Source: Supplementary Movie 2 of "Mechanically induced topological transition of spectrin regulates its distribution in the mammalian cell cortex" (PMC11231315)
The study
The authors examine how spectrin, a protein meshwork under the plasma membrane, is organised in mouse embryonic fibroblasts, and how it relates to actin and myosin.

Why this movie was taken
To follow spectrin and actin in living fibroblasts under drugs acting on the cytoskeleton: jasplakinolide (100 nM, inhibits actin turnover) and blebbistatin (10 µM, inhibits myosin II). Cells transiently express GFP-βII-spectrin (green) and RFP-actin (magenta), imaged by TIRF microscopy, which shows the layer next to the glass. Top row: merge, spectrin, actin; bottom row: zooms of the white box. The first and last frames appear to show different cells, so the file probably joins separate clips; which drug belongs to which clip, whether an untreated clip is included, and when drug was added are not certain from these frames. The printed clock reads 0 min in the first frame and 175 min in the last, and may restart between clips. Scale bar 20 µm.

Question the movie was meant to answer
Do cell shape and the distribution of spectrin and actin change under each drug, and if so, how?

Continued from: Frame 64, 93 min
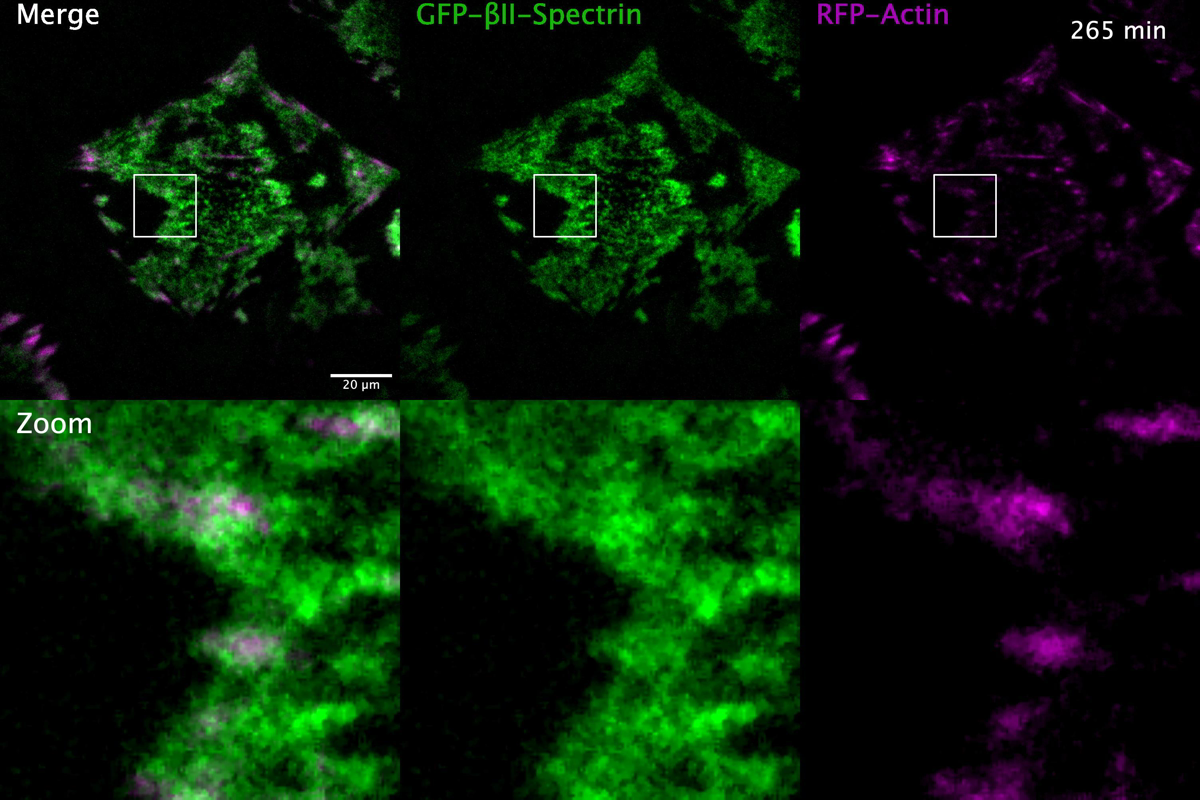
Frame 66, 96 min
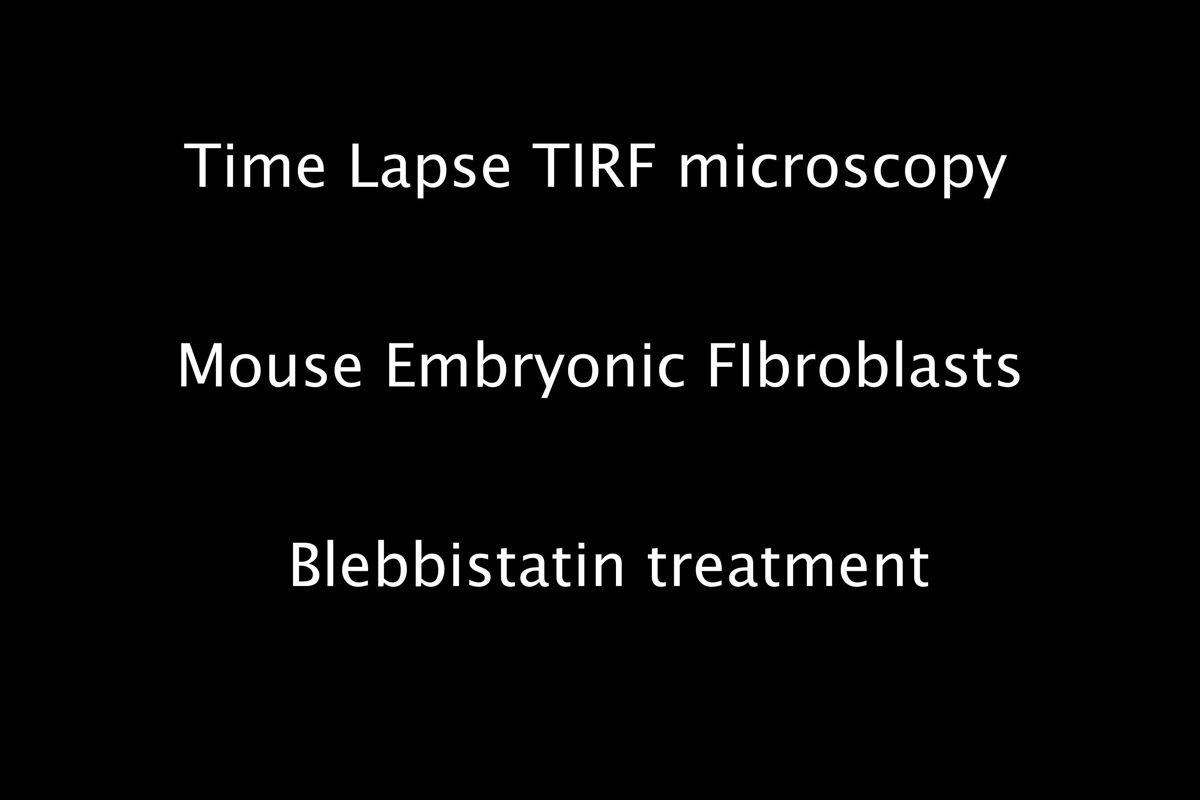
No cell is visible in this frame, so it shows no new response. The fibroblast named as jasplakinolide-treated by the opening card ends its record at 265 min on the printed clock, and this second card introduces the blebbistatin clip. The first cell's tensed corners, local contraction, near standstill and long-lived actin foci that were not rebuilt into fibres fit myosin II still pulling on poorly recycled filaments.

The next cells should test the opposite perturbation. Blebbistatin holds myosin II in a state that binds actin only weakly, so filaments can still turn over but lose contractile pulling. In other fibroblasts it dissolves stress fibres and turns flat lamellipodia into ruffles; even at 75 µM, above the 10 µM used here, the loss of stress fibres can be incomplete (PMC3396643). If contraction drove the dense βII-spectrin clusters seen here, the mesh should become more even; if clusters persist, another process, such as membrane folding or retraction, must contribute.

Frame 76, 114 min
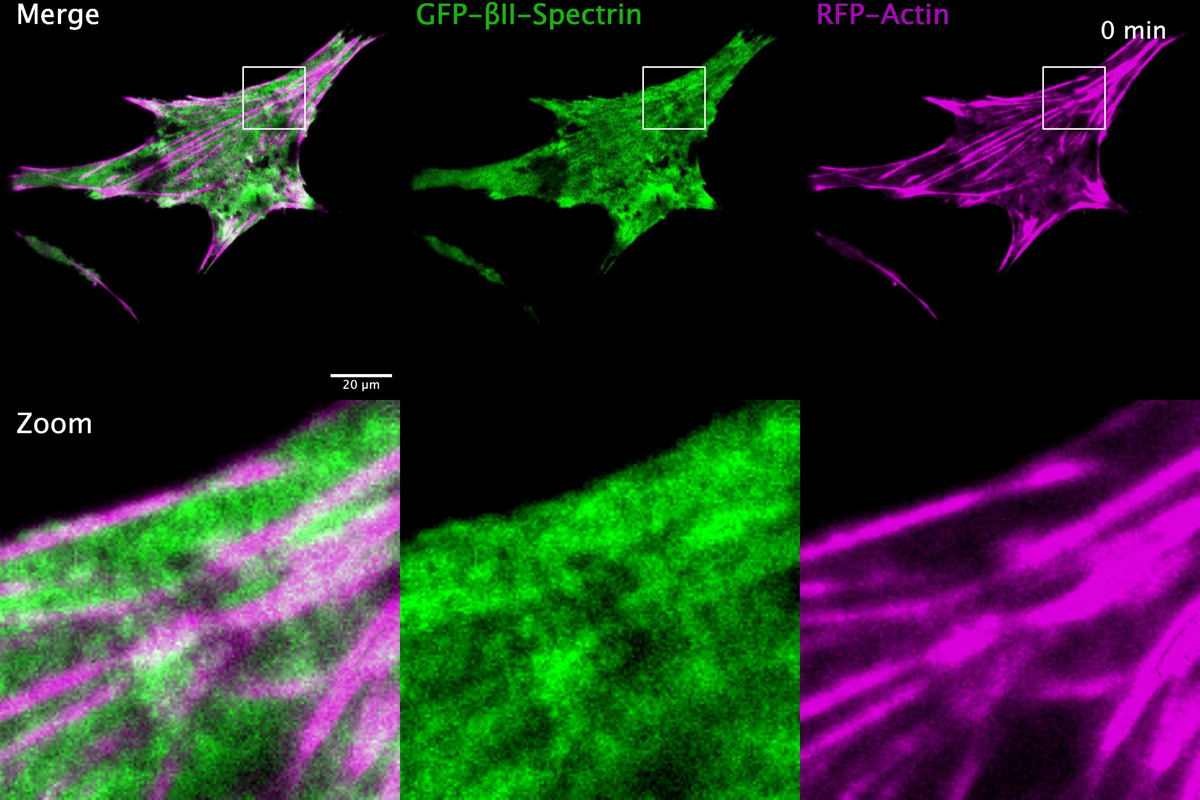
This new fibroblast still has a fully contractile cortex at 0 min on the printed clock, so myosin II inhibition has not visibly taken effect. Thick stress fibres run along the cell and converge in its upper extension, and inward-curved edges span pointed, actin-rich corners, as expected when bundles pull against firm adhesions. Blebbistatin usually weakens such fibres within minutes, so this is probably a pre-drug frame or one taken just after addition. It serves as the starting state, and differences from the previous cell are not a drug response.

βII-spectrin spreads across most of the ventral cortex. In the zoom it fills the band between the edge bundle and the inner fibres, but it also overlaps parts of the thick inner bundle and gathers beside a junction of fibres, so the two systems again separate only partly. Small spectrin-poor holes lie toward the lower right of the cell, beside dense spectrin. Sparse mesh or membrane lifted from the glass could explain them, and they exist before any visible loss of tension.

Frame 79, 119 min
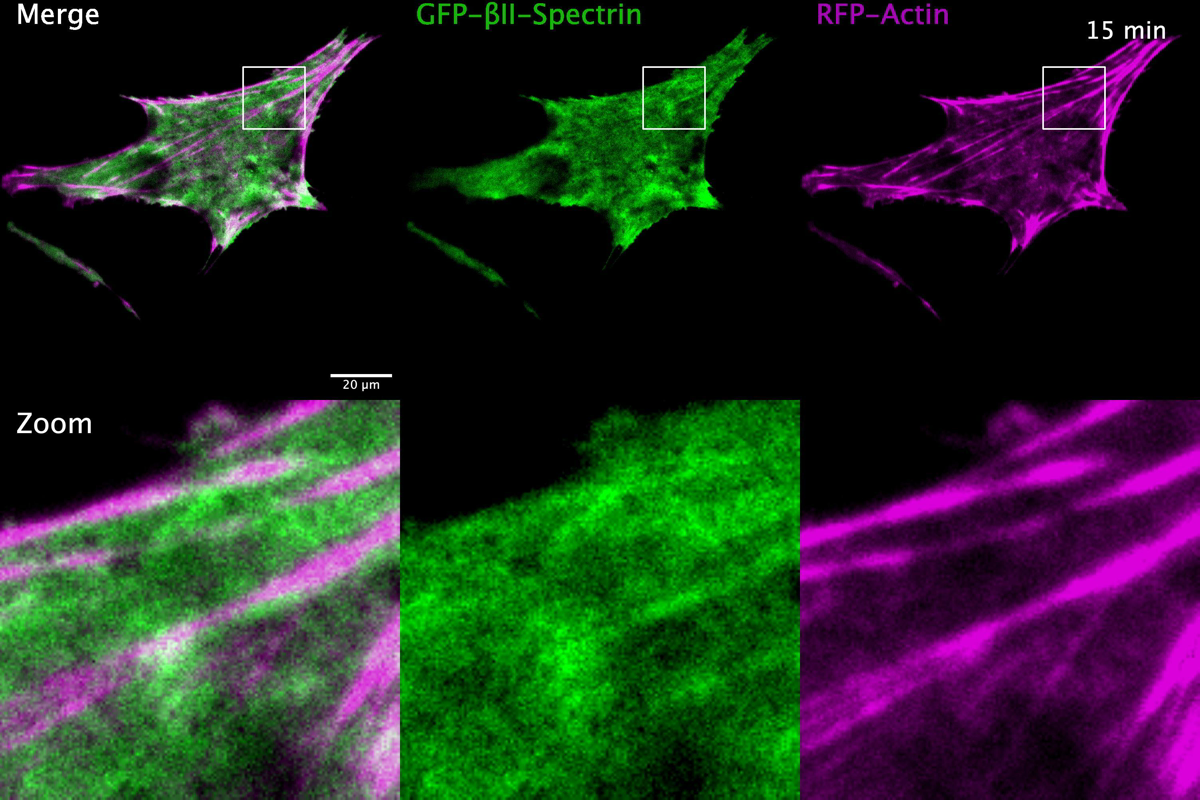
The fibroblast is dismantling its inner contractile bundles while its edge cables survive, the pattern expected if myosin II is starting to fail. In the zoom, the thick inner bundle loses much of its mass by 5 min on the printed clock and resolves into slimmer, separated fibres by 10-15 min, when about a third of the zoom's bundled area has lost at least half its actin. Many central ventral fibres fade too. Without myosin pulling, filaments probably unbundle and disassemble. Inward-curved edges and pointed corners show that some tension or firm adhesion remains. The first cell also thinned a bundle, so ordinary turnover is possible, but the loss here is broader.

βII-spectrin does not collapse with the bundle: it already overlapped it, and where the bundle thins spectrin keeps pace with the rest of the zoom. The cluster beside the former fibre junction stays and grows taller, and the small holes toward the lower right are hardly reduced in total. Losing this bundle therefore has little immediate effect on the mesh, which argues against a simple rule that bundles exclude spectrin.

The lower extension shortens, leaving thin strands, while a small actin- and spectrin-containing protrusion emerges from the upper edge by 15 min. Actin assembly probably drives it where tension has eased.

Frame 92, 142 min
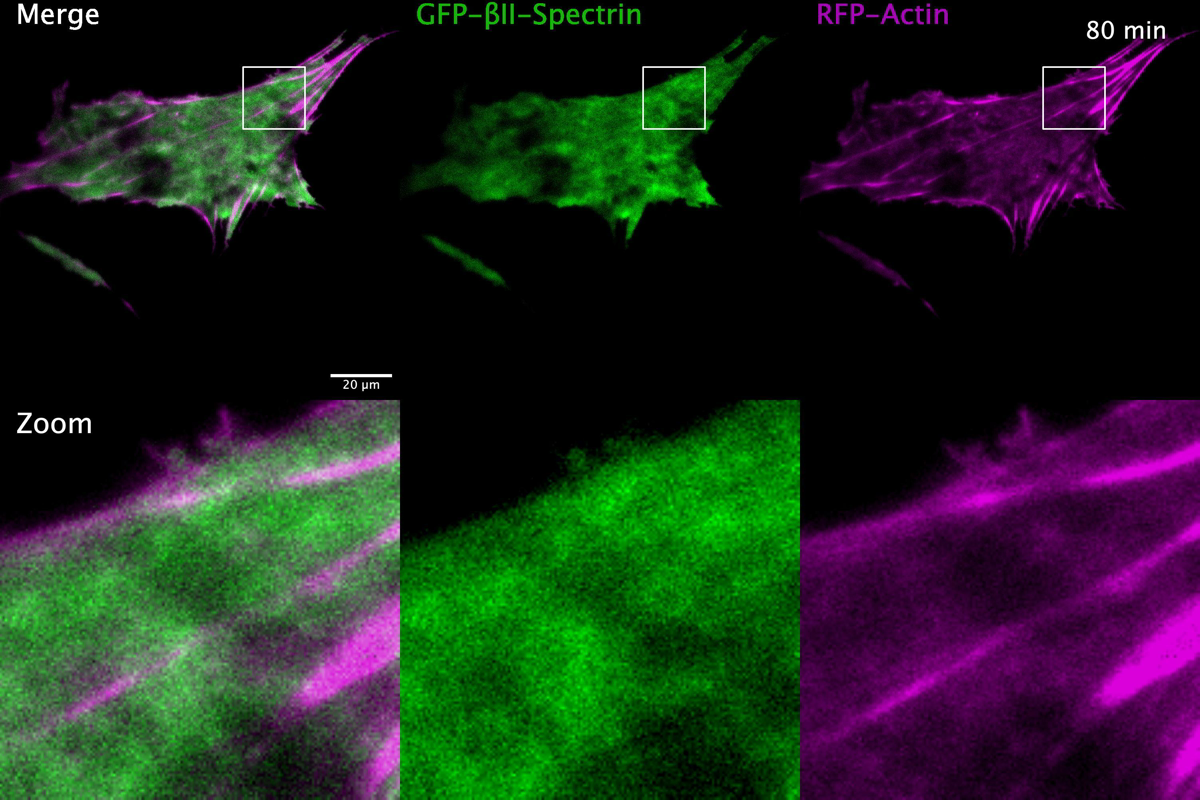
The fibroblast is losing contractile control of its margin, so assembly-driven protrusion now reshapes it, as expected when myosin II fails but actin still turns over. From about 25 min on the printed clock, the inward-curved edge between its left tip and upper-left corner fills with a broad, ragged lamella, and by about 50-55 min the cell's footprint is nearly a fifth larger than at the start, then levels off. The small upper-edge protrusion keeps ruffling, swells by 70 min and shrinks to spikes by 80 min, so actin is still being assembled and removed.

In the zoom, the inner bundle splays around 25 min, then thins to a slender fibre, and the outer part of the edge cable dissolves into a diffuse band by 60-80 min. Thick bundles persist in the upper extension and at the lower end, so the loss of tension is partial or adhesion holds them.

In the zoom, βII-spectrin becomes smoother until about 60 min, and the junction cluster softens into a broad patch, consistent with contraction having maintained it; contrast is already rising slightly by 80 min. Many of the small holes toward the lower right fill in by about 50 min. Bleaching and noise may blunt the contrast, though, and the left side gains spectrin-poor patches, so the mesh as a whole does not become uniform.

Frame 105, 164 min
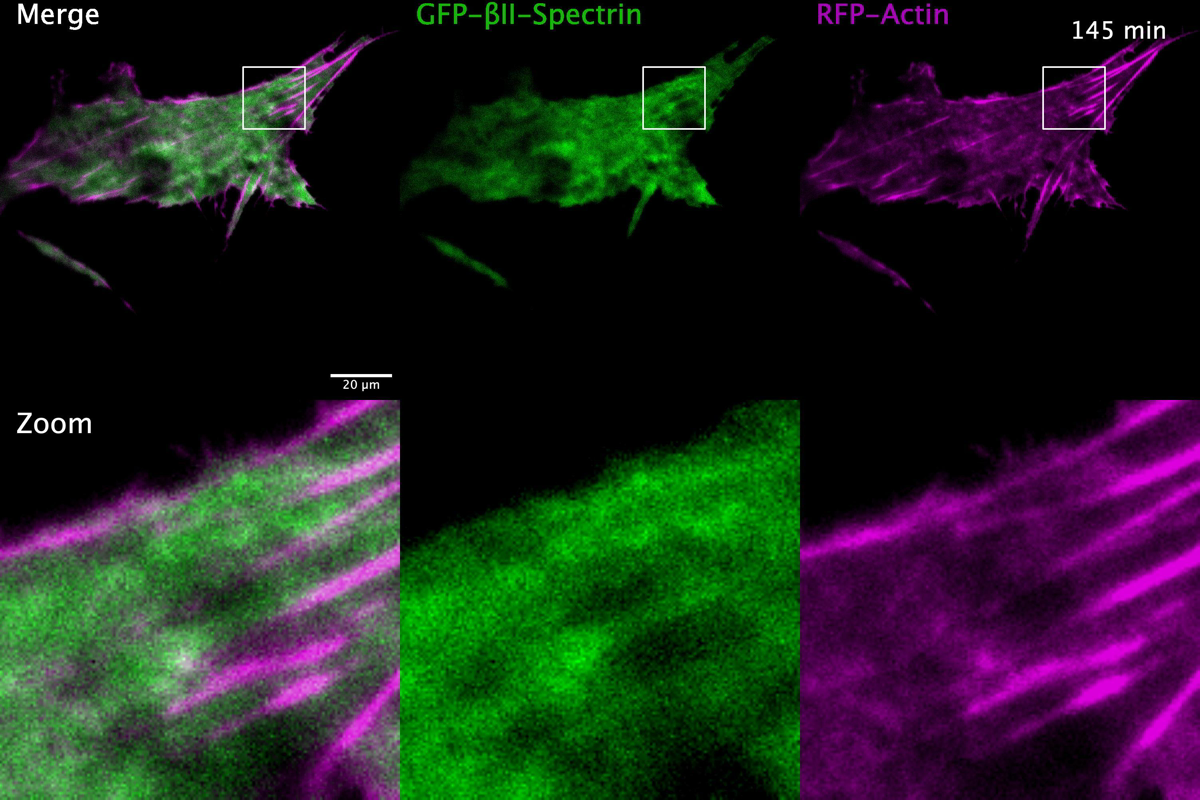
The fibroblast is redistributing its remaining actin into finer bundles rather than simply losing it, which points to partial myosin II inhibition with turnover still running; its total ventral actin signal now stays level. In the zoom, the slender inner fibre breaks up by 100 min on the printed clock, and from 115 min the thick bundle beside it splays into several parallel fibres reaching further into the cell. Weaker pulling, with less crosslinking by myosin, could let it unbundle. Actin along the upper edge sharpens again by 115 min, so the earlier loss of that cable was not permanent. The upper-edge ruffle swells near 90 and 125 min and shrinks to spikes between, while another protrusion grows from the upper-left margin. The lower end collapses into one thin tail by 100 min, probably as an adhesion released.

βII-spectrin becomes patchier around the new fibres: sparse lanes open between them. The softened cluster tightens again at nearly the same place, regaining its original contrast by about 140 min, and the new fibres come to end beside it, partly overlapping. The earlier smoothing was therefore reversible, and because the site stays fixed while bundles change, a local membrane or adhesion feature probably holds spectrin there.

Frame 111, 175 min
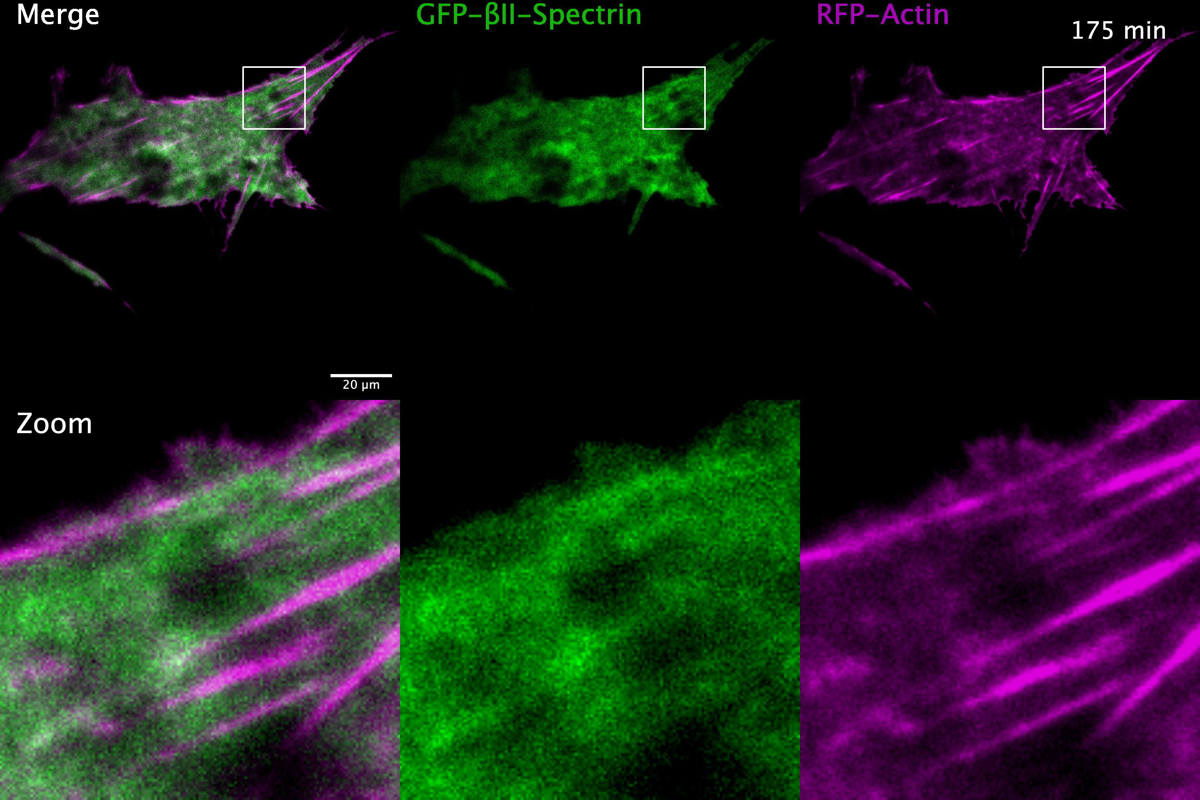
The fibroblast keeps renewing its margin while retaining stress fibres, which supports partial myosin II inhibition with actin turnover intact. In the zoom, the recurring ruffle outside the edge cable reappears as a small spiky lamella by 150 min on the printed clock, broadens to about 5 µm² by 160-165 min, then shrinks a little and ruffles without advancing. Actin assembly probably drives it where the cable no longer restrains the membrane, yet the cable persists behind it. Inside, the middle bundle lengthens inward and a lower short, thick bundle becomes a longer, slimmer one, so filaments are still being added or rearranged.

βII-spectrin stays much fainter than actin in the lamella and brightens and dims as it widens and shrinks, peaking at 165 min and dropping again by 170 min. That fits the exclusion of spectrin from leading-edge structures seen in other fibroblasts (PMC7547731) better than a lasting filling-in. A spectrin-poor lane becomes a rounder gap, also poor in actin, perhaps where membrane lifts from the glass. The cluster at the bundles' inner ends persists. Overall, this cell keeps its extensions and a broad but uneven mesh, without the first cell's tearing and collapse into static actin remnants.

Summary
The fibroblast cortex couples contractile actin bundles, anchored at adhesions, to a βII-spectrin mesh under the membrane. Title cards name jasplakinolide for the first cell and blebbistatin for the second. Times are from the printed clock, which restarts between clips.

The jasplakinolide cell starts tensed, with spectrin mostly between fibres. Its left lamella withdraws by 40 min and fibres rearrange until about 75 min, while spectrin signal rises by more than half. Spectrin compacts along the zoomed actin fibre by 105 min, and between 105 and 110 min a gap opens behind the margin. From about 135 min the cortex comes nearly to a standstill. By 165 min the bundles have become short actin remnants, which erode slowly until 265 min while the corners hold. Spectrin persists as a gapped mesh that overlaps surviving actin more than before but also extends beyond it.

The blebbistatin cell's central bundles thin by 5-15 min, an inward-curved edge fills with lamella from about 25 min, and its footprint grows by nearly a fifth by 50-55 min. Protrusions ruffle throughout. In the zoom its spectrin smooths until about 60 min, then becomes patchy again, clearly by 115 min. Finer bundles remain at 175 min, fitting partial loss of contraction with continuing actin assembly.

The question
Partly. Both cells change shape and cortical organisation. The jasplakinolide cell keeps its corners but loses lower-left margin and most stress fibres; its spectrin condenses with actin, then remains as a gapped, nearly static mesh around actin foci (0, 105 and 265 min). The blebbistatin cell loses central bundles, fills a concave edge and keeps its extensions; its spectrin stays broad, with milder clusters and holes (15 and 175 min). This is compatible with contraction helping to condense spectrin, but clusters also tighten under blebbistatin and thinning the inner bundle barely altered the mesh at first. There is one main cell per drug and no marked drug addition. The only comparison without a named drug is a different cell in a companion movie, which keeps remodelling its fibres and lamellae for over four hours. In the first clip spectrin brightens, and later both markers dim, in several cells at once, so focus, bleaching and membrane height are uncontrolled.

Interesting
1. In the jasplakinolide cell, a gap of at least 50 µm² opens within 5 min, then grows slowly to about 130 µm² within the zoom, while gaps near the upper and right corners sharpen or widen over the same minutes. The cortex may release stored tension when an adhesion or fibre fails. Confidence is moderate for the timing, low for the cause. Membrane and adhesion markers with confocal imaging would separate tearing from lifting; laser cutting would test recoil.

2. The same cell ruffles and rearranges for over an hour, yet is nearly static from about 135 min. Stabilised filaments may gradually use up the actin available for rebuilding. Confidence is moderate for the standstill, low for the cause, because the time of drug addition is unknown. Photobleaching recovery of actin and spectrin through the treatment, with a vehicle control, would test this.

3. In the blebbistatin cell, a spectrin cluster near the bundle junction softens by 90-100 min, then regains its contrast at nearly the same place by 140 min while the bundles around it change. A local membrane or adhesion site may retain spectrin despite weakened contraction. Confidence is low; folding is possible. Ankyrin, paxillin and membrane imaging, with blebbistatin washout, would test this.

